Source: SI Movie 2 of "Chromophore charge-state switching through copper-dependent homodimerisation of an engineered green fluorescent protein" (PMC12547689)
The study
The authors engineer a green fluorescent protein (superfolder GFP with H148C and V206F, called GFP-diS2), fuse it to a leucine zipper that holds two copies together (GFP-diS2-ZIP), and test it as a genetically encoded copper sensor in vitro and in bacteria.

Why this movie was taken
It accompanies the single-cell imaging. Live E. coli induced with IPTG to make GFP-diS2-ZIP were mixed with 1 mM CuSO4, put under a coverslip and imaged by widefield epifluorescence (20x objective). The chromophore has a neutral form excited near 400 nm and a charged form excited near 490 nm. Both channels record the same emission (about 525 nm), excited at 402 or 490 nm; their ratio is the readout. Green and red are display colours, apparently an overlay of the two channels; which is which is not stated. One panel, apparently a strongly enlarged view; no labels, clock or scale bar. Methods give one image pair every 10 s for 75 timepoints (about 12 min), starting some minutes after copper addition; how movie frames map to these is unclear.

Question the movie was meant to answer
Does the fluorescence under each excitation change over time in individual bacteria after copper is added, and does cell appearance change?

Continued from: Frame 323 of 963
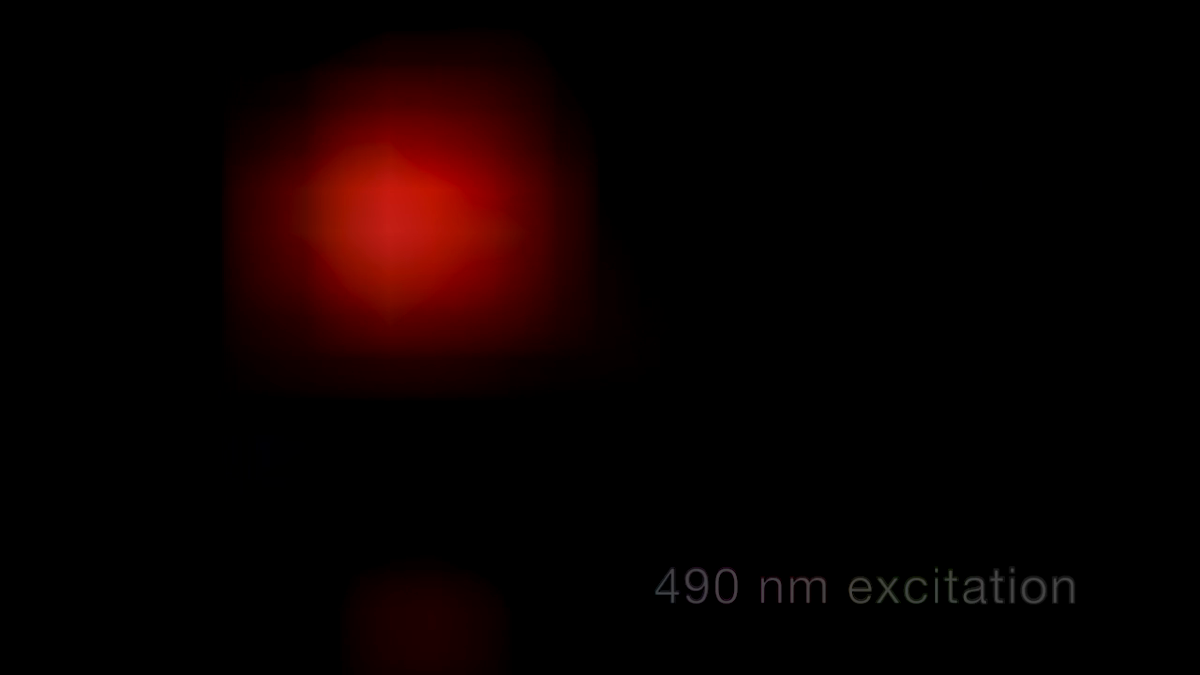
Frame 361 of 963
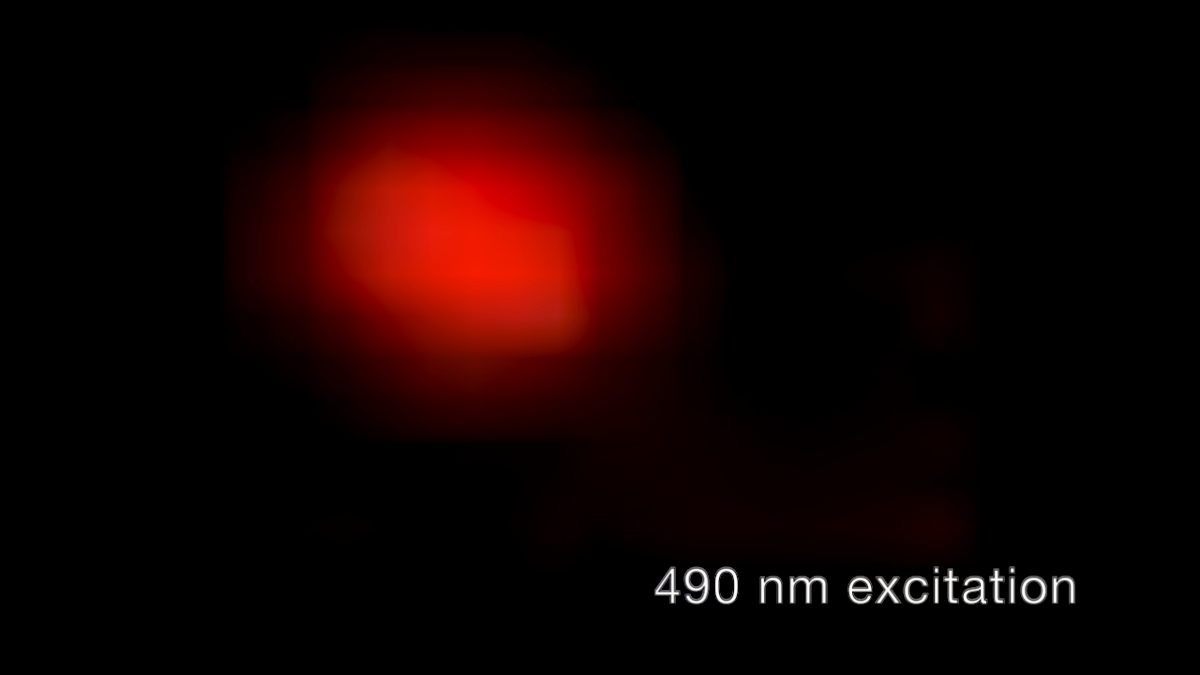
The bacterium's charged-form GFP-diS2-ZIP signal rises by nearly two thirds in about 1.5 min. For the first 40 s the gain is about a third, the same as the neutral form showed over the matching stretch, so both channels probably brighten together because the cell settles or tips into focus. After that they part: the charged signal keeps climbing while the neutral one had begun to fall. Focus, leakage, bleaching or quenching of the whole pool would not by themselves drive the channels in opposite directions. The divergence therefore favours some sensor shifting from neutral to charged chromophore, as copper binding or oxidation near the 148 thiols could cause; light-driven conversion would look the same.

The dim surround brightens even more than the core, so the rise is not a display limit, and this stretch is essentially unsaturated. The rounded glow stretches into a short, slanted body, much as it did early in the 402 nm passage, supporting a replay of the same cell or pair. The faint second source fades almost to background, and other dim patches come and go, so I now doubt it was another cell and would not read the patches as leaked sensor.

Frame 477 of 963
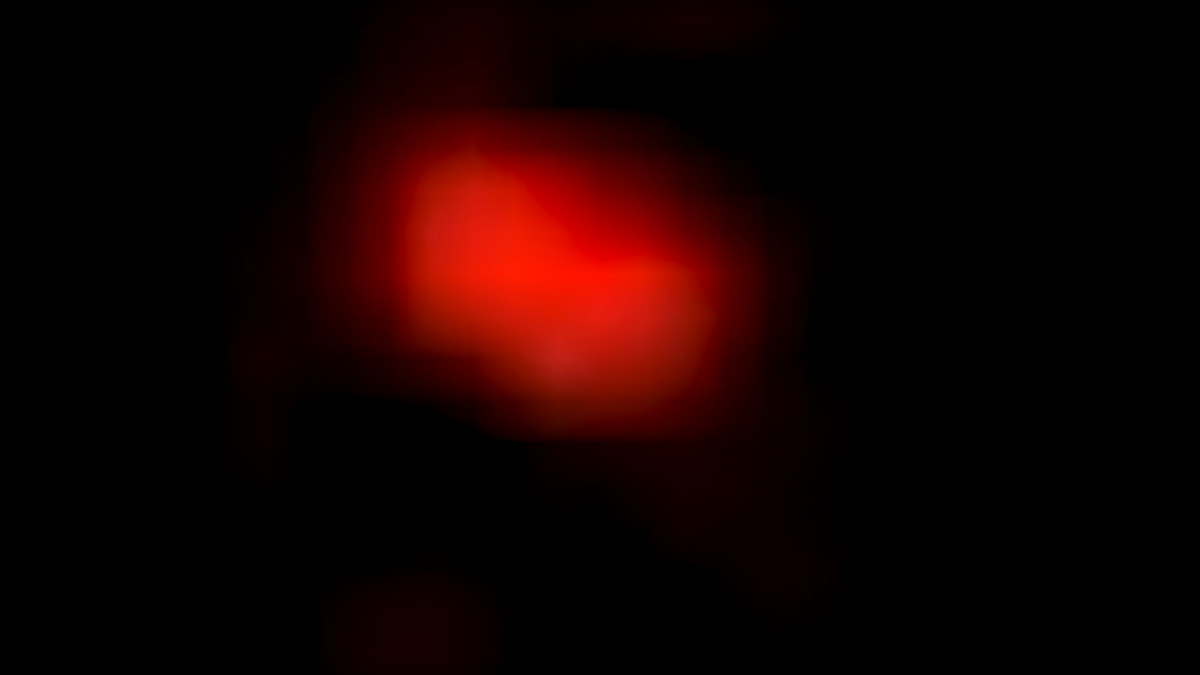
The bacterium, or attached pair, raises its charged-form GFP-diS2-ZIP signal by about another fifth over the first two minutes or so, then holds it level, while the neutral form at matching times falls by more than half. By the time it levels, the charged signal is nearly twice its starting value. Bleaching, quenching or leakage of the whole sensor pool should dim both forms, so this supports a neutral-to-charged shift. There is a precedent in other work: chemical modification at residue 148 of a superfolder GFP variant nearly abolishes emission excited near 400 nm and raises that excited near 485 nm several-fold (PMC5355941). Copper binding or oxidation near the 148 thiols could act in a similar way, but so could the light: near-400 nm exposure converts neutral wild-type GFP to the charged form. A copper-free control would separate these.

A small part of the core now reaches the display limit, but the dimmer flanks level off as well, so saturation is not the only reason the gain stops. Two lobes emerge as the surrounding haze contracts, and settling into focus probably contributes. No separation or burst is visible.

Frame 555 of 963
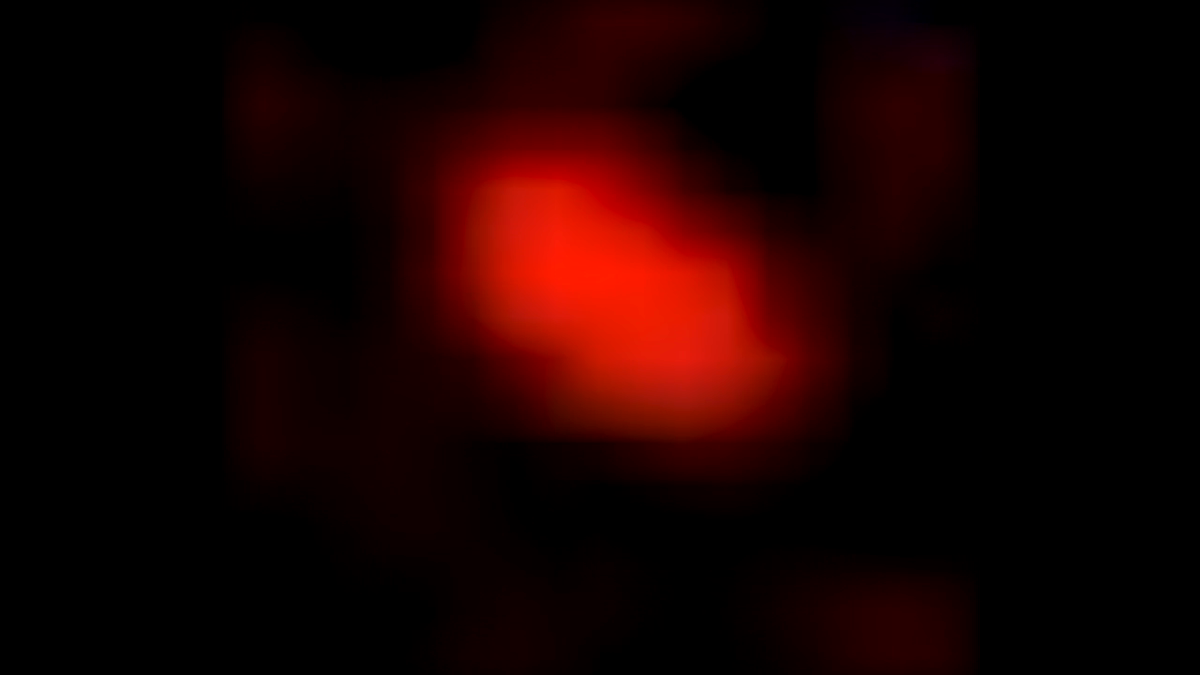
The bacterium, or attached pair, keeps its charged-form GFP-diS2-ZIP signal high with no sustained rise or fall, over a stretch in which the neutral-form signal at matching times halves. The dimmer flanks, which do not saturate the display, hold their level, arguing against a large hidden loss by leakage, quenching or bleaching of the whole pool. In other GFPs the two forms often exchange protons quickly, so bleaching only neutral molecules would tend to drain both; a shift in their balance fits better. Copper binding or thiol oxidation near residue 148 could cause that, as could light.

The gain that conversion predicts was seen earlier, yet here the neutral form keeps falling without further gain. What remains to convert may be small against a large charged pool, the gain may be offset by bleaching or quenching, or part of it lost to saturation.

The lobes merge into a slanted rod, briefly notch and merge again, while the body drifts slightly late on, consistent with loose rocking rather than division. No burst is visible.

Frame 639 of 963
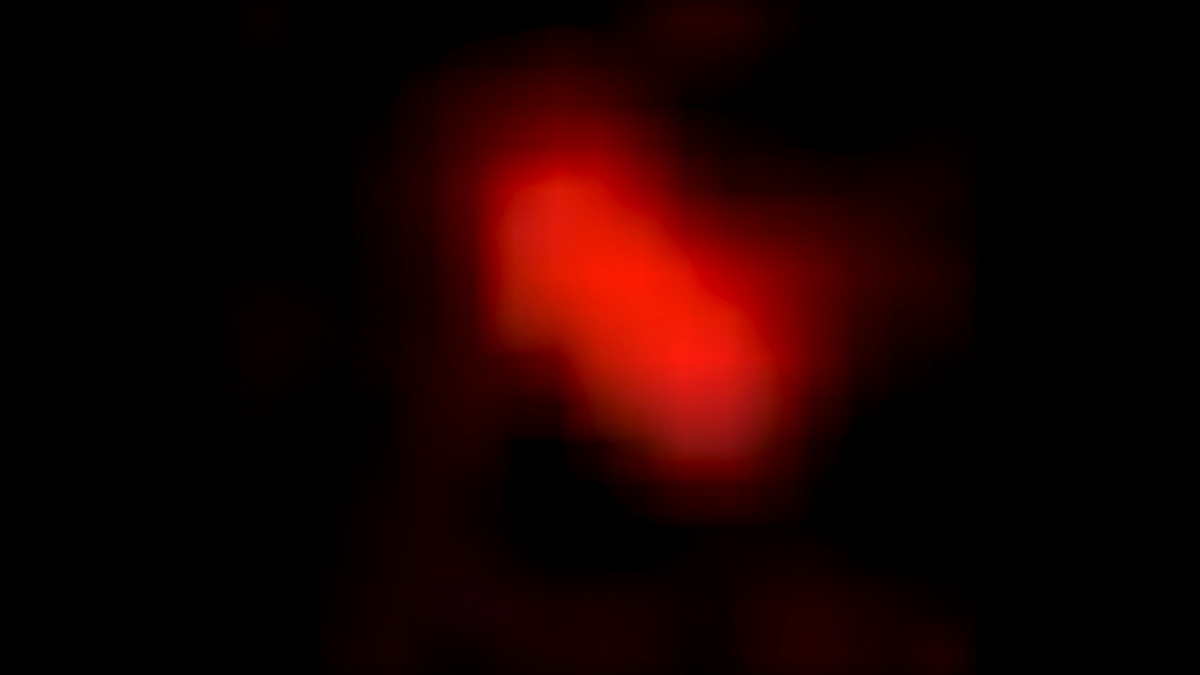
The bacterium, or attached pair, keeps its charged-form GFP-diS2-ZIP signal high through the late part of the series, where the neutral form kept slowly fading. The bright core changes shape but shows no sustained rise or fall, and the flanks show no clear decline. This cell ends with a much higher charged-to-neutral ratio: most of the change comes from neutral loss, with a smaller part from the near-doubling of charged signal early in the series. Copper binding or thiol oxidation near residue 148 could cause this; light-driven conversion remains possible, and saturation of a small part of the core could still hide a modest change.

The body turns steeper, flattens, then steepens again. Its turns follow those of the 402 nm passage image by image, so both passages show the same cell at the same times. A side notch comes and goes without separation, which fits loose rocking of an intact body rather than division, and no burst is visible.

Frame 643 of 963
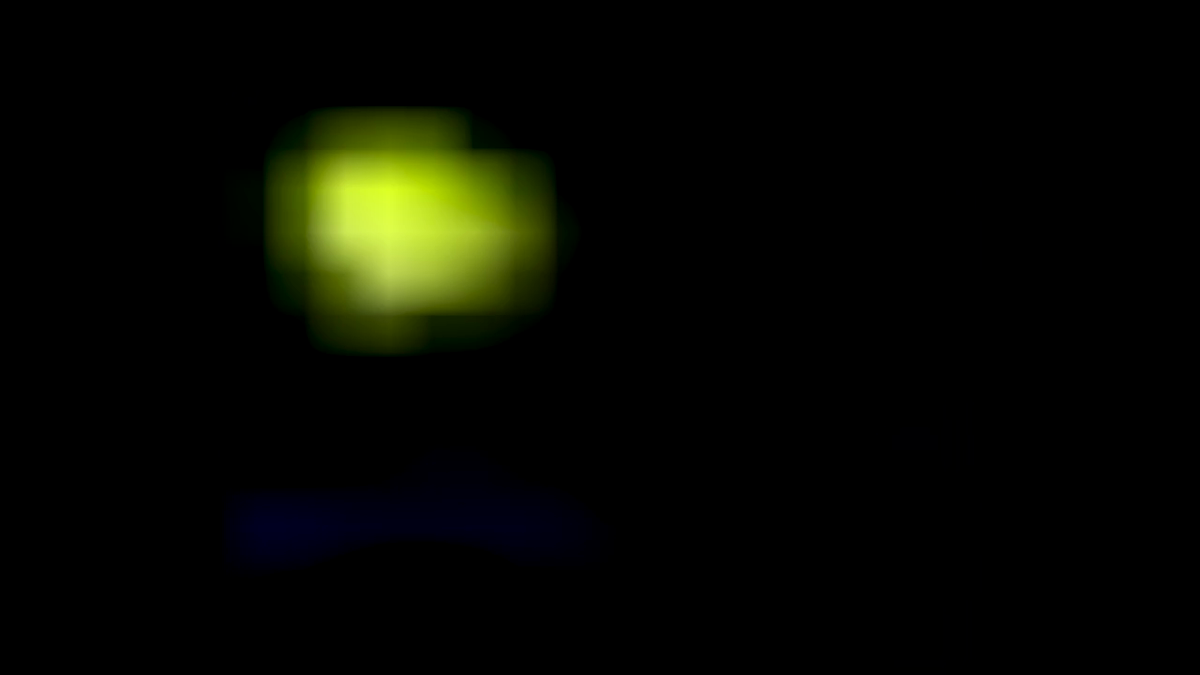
The movie now cuts to a third passage, and the bacterium, or attached pair, appears to be shown with neutral- and charged-form GFP-diS2-ZIP signals overlaid. The abrupt change is not a copper response: the elongated charged-form body was steady up to the cut, and a compact, rounded source then replaces it elsewhere in the view. The rounded shape recalls the starts of both earlier passages, so the series probably begins again with the same cell, though no caption confirms it yet.

The blended signal suggests that both chromophore forms are abundant and share one cell body, as expected for a soluble cytoplasmic sensor. Each channel is probably scaled separately, so the blend does not mean equal amounts. If the earlier trends belong to this cell, the neutral contribution should fade while the charged one persists, raising the ratio. Parallel dimming would instead favour quenching, bleaching or sensor loss.

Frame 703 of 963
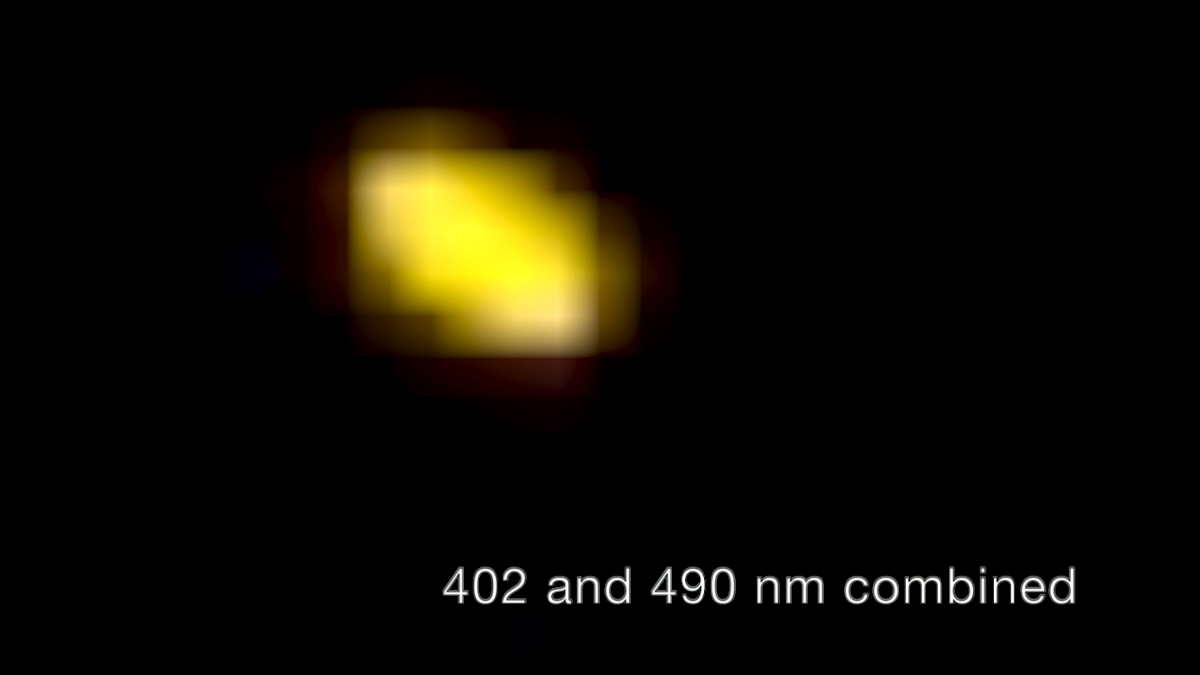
The bacterium's GFP-diS2-ZIP begins to shift from neutral toward charged chromophore. The caption now confirms that both excitations are combined. Both signals rise for the first 40 s or so, as they did in their separate passages, probably while the cell settles into focus. The charged signal then keeps climbing, to nearly twice its start by about 2.3 min, while the neutral one peaks and begins to slip. The body passes from mainly neutral signal to a near-even blend; where the two cross has no absolute meaning, because each channel is scaled separately and this overlay trims the dim flanks seen in the single passages.

The outer rim, which does not saturate, goes from mostly neutral signal to mostly charged, so the change is not a clipping artefact of the core. Defocus or leakage alone should leave the ratio roughly unchanged.

The shift reaches both ends together, as expected for soluble sensor throughout the cytoplasm. Copper binding or thiol oxidation near residue 148 could produce it, but light-driven conversion remains possible without a copper-free control.

The compact glow stretches into the familiar slanted, notched rod, a replay of the same cell. It drifts slightly, with no separation or burst visible.

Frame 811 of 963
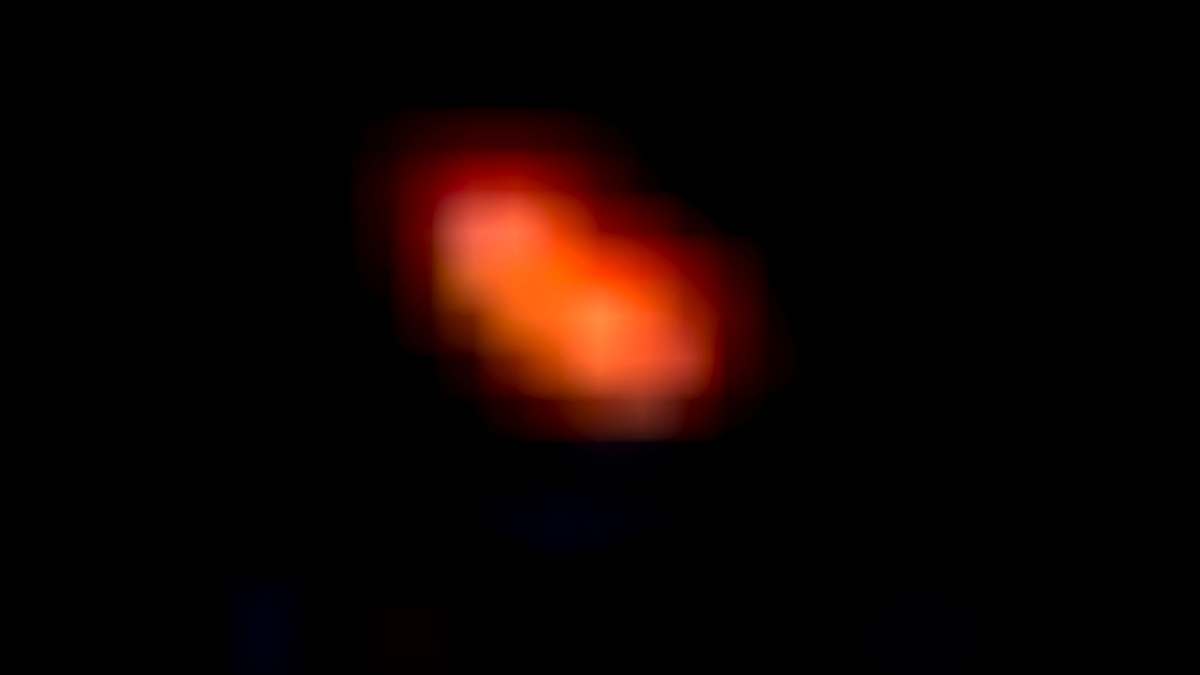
The bacterium's GFP-diS2-ZIP keeps shifting toward the charged form, slowly at first and faster in the second half. Over about 4 min the neutral signal falls by some 60%, thinning throughout both lobes, including the ends, and charged signal clearly dominates by the end.

The charged-only fringe also becomes brighter and wider. Because it is too dim to saturate and has no neutral counterpart, it shows a modest further gain of charged signal, though slight defocus could broaden it too.

Simple bleaching or one-step conversion under steady light should lose a constant share of the neutral form per minute. Here the share lost grows about twofold or more, and the separate 402 nm passage, which barely saturates, shows the same slow start, so clipping does not explain it. A delay fits copper or oxidation overcoming glutathione buffering and export. A nonlinear display, or a cell still coming into focus while it loses neutral sensor, could mimic it, and a copper-free control is still needed.

The body drifts by less than half its length while its notch comes and goes. It shows no separation or burst, so the sensor changes state without visible lysis.

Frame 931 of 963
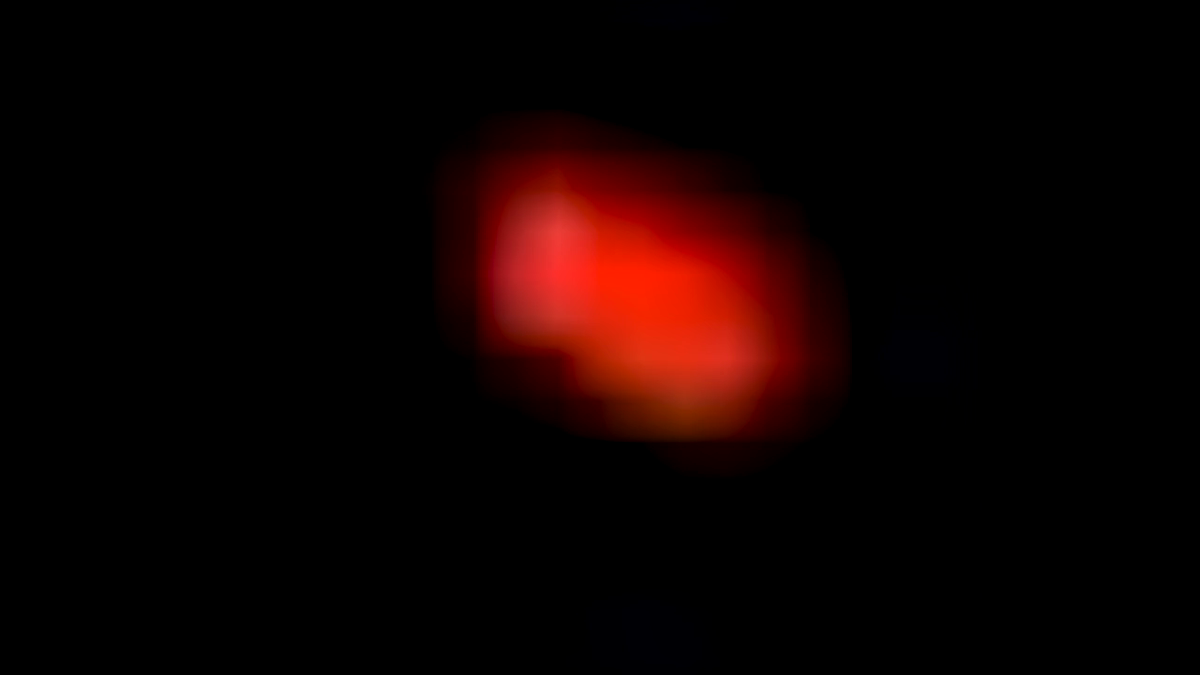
The bacterium's GFP-diS2-ZIP finishes the later part of its visible shift toward charged chromophore. The neutral contribution, already down to about a third of its maximum, roughly halves again, mostly at first and then slowly, leaving the waist almost purely charged and only faint neutral signal in the lobes and along one flank. The charged signal stays level, so in this stretch the ratio rises through neutral loss alone. Slowing as convertible neutral sensor runs out would fit copper binding or thiol oxidation near residue 148, but also light-driven conversion; a copper-free control is still needed to choose.

The charged fringe no longer grows. It is widest on the flank opposite the neutral remnant, because the two signals sit about a tenth of a body length apart, as a small optical offset or cell movement between the paired exposures would produce. Such an offset cannot explain the neutral loss throughout the body.

The body rocks between flatter and steeper angles over about 4.7 min, with no clear lengthening, separation or burst. Its sensor therefore changes state without visible lysis.

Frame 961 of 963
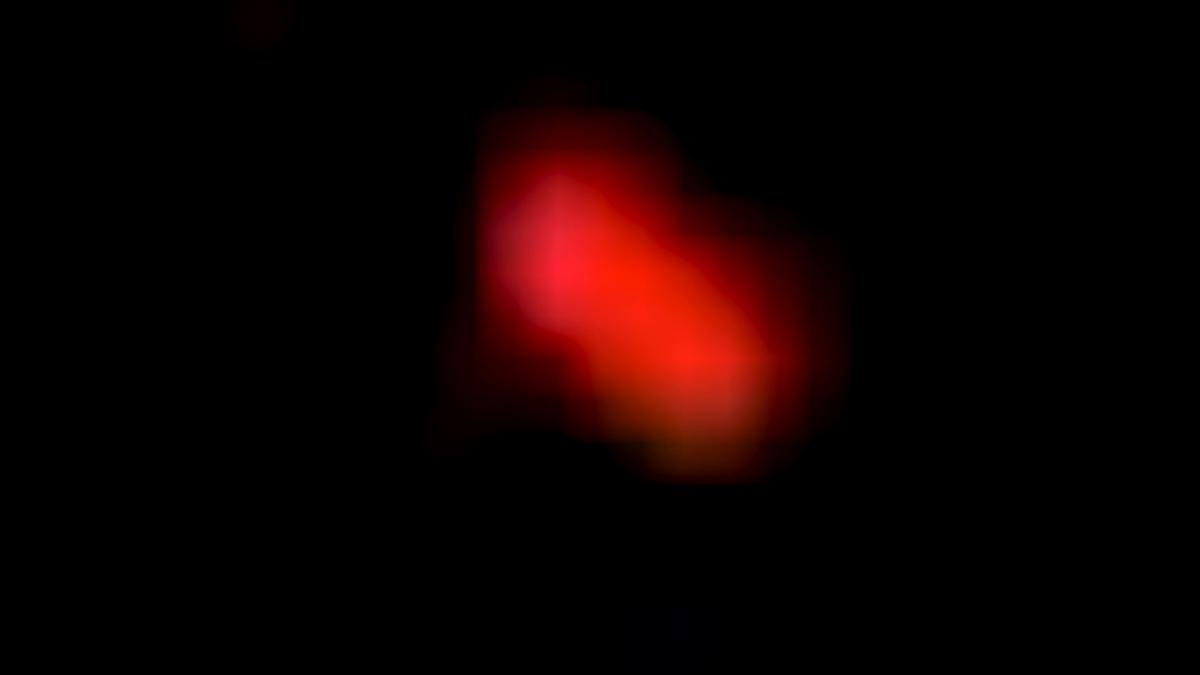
The bacterium's GFP-diS2-ZIP is close to the end of its visible shift, with most of the signal now from the charged chromophore, but it has not clearly reached a steady state. Over about 70 s the charged signal stays level, while the faint neutral remnant flickers in either lobe and still drifts down by roughly 15%, close to the slow late decline of the 402 nm passage. A small sensor pool may still be converting because copper binding or oxidation near residue 148 is incomplete, or the converted protein may retain some neutral form while bleaching slowly removes the rest.

The body steepens, flattens and steepens again, as a loosely held cell would. The faint charged signal beside it at the end appears too briefly to call leakage.

By the end of the series, the sensor's channel balance has changed strongly, through a large neutral-form loss and a smaller early charged-form gain, without separation or visible lysis. That fits a copper response, but this movie alone cannot exclude light-driven conversion, and intact fluorescence does not prove the cell is alive.

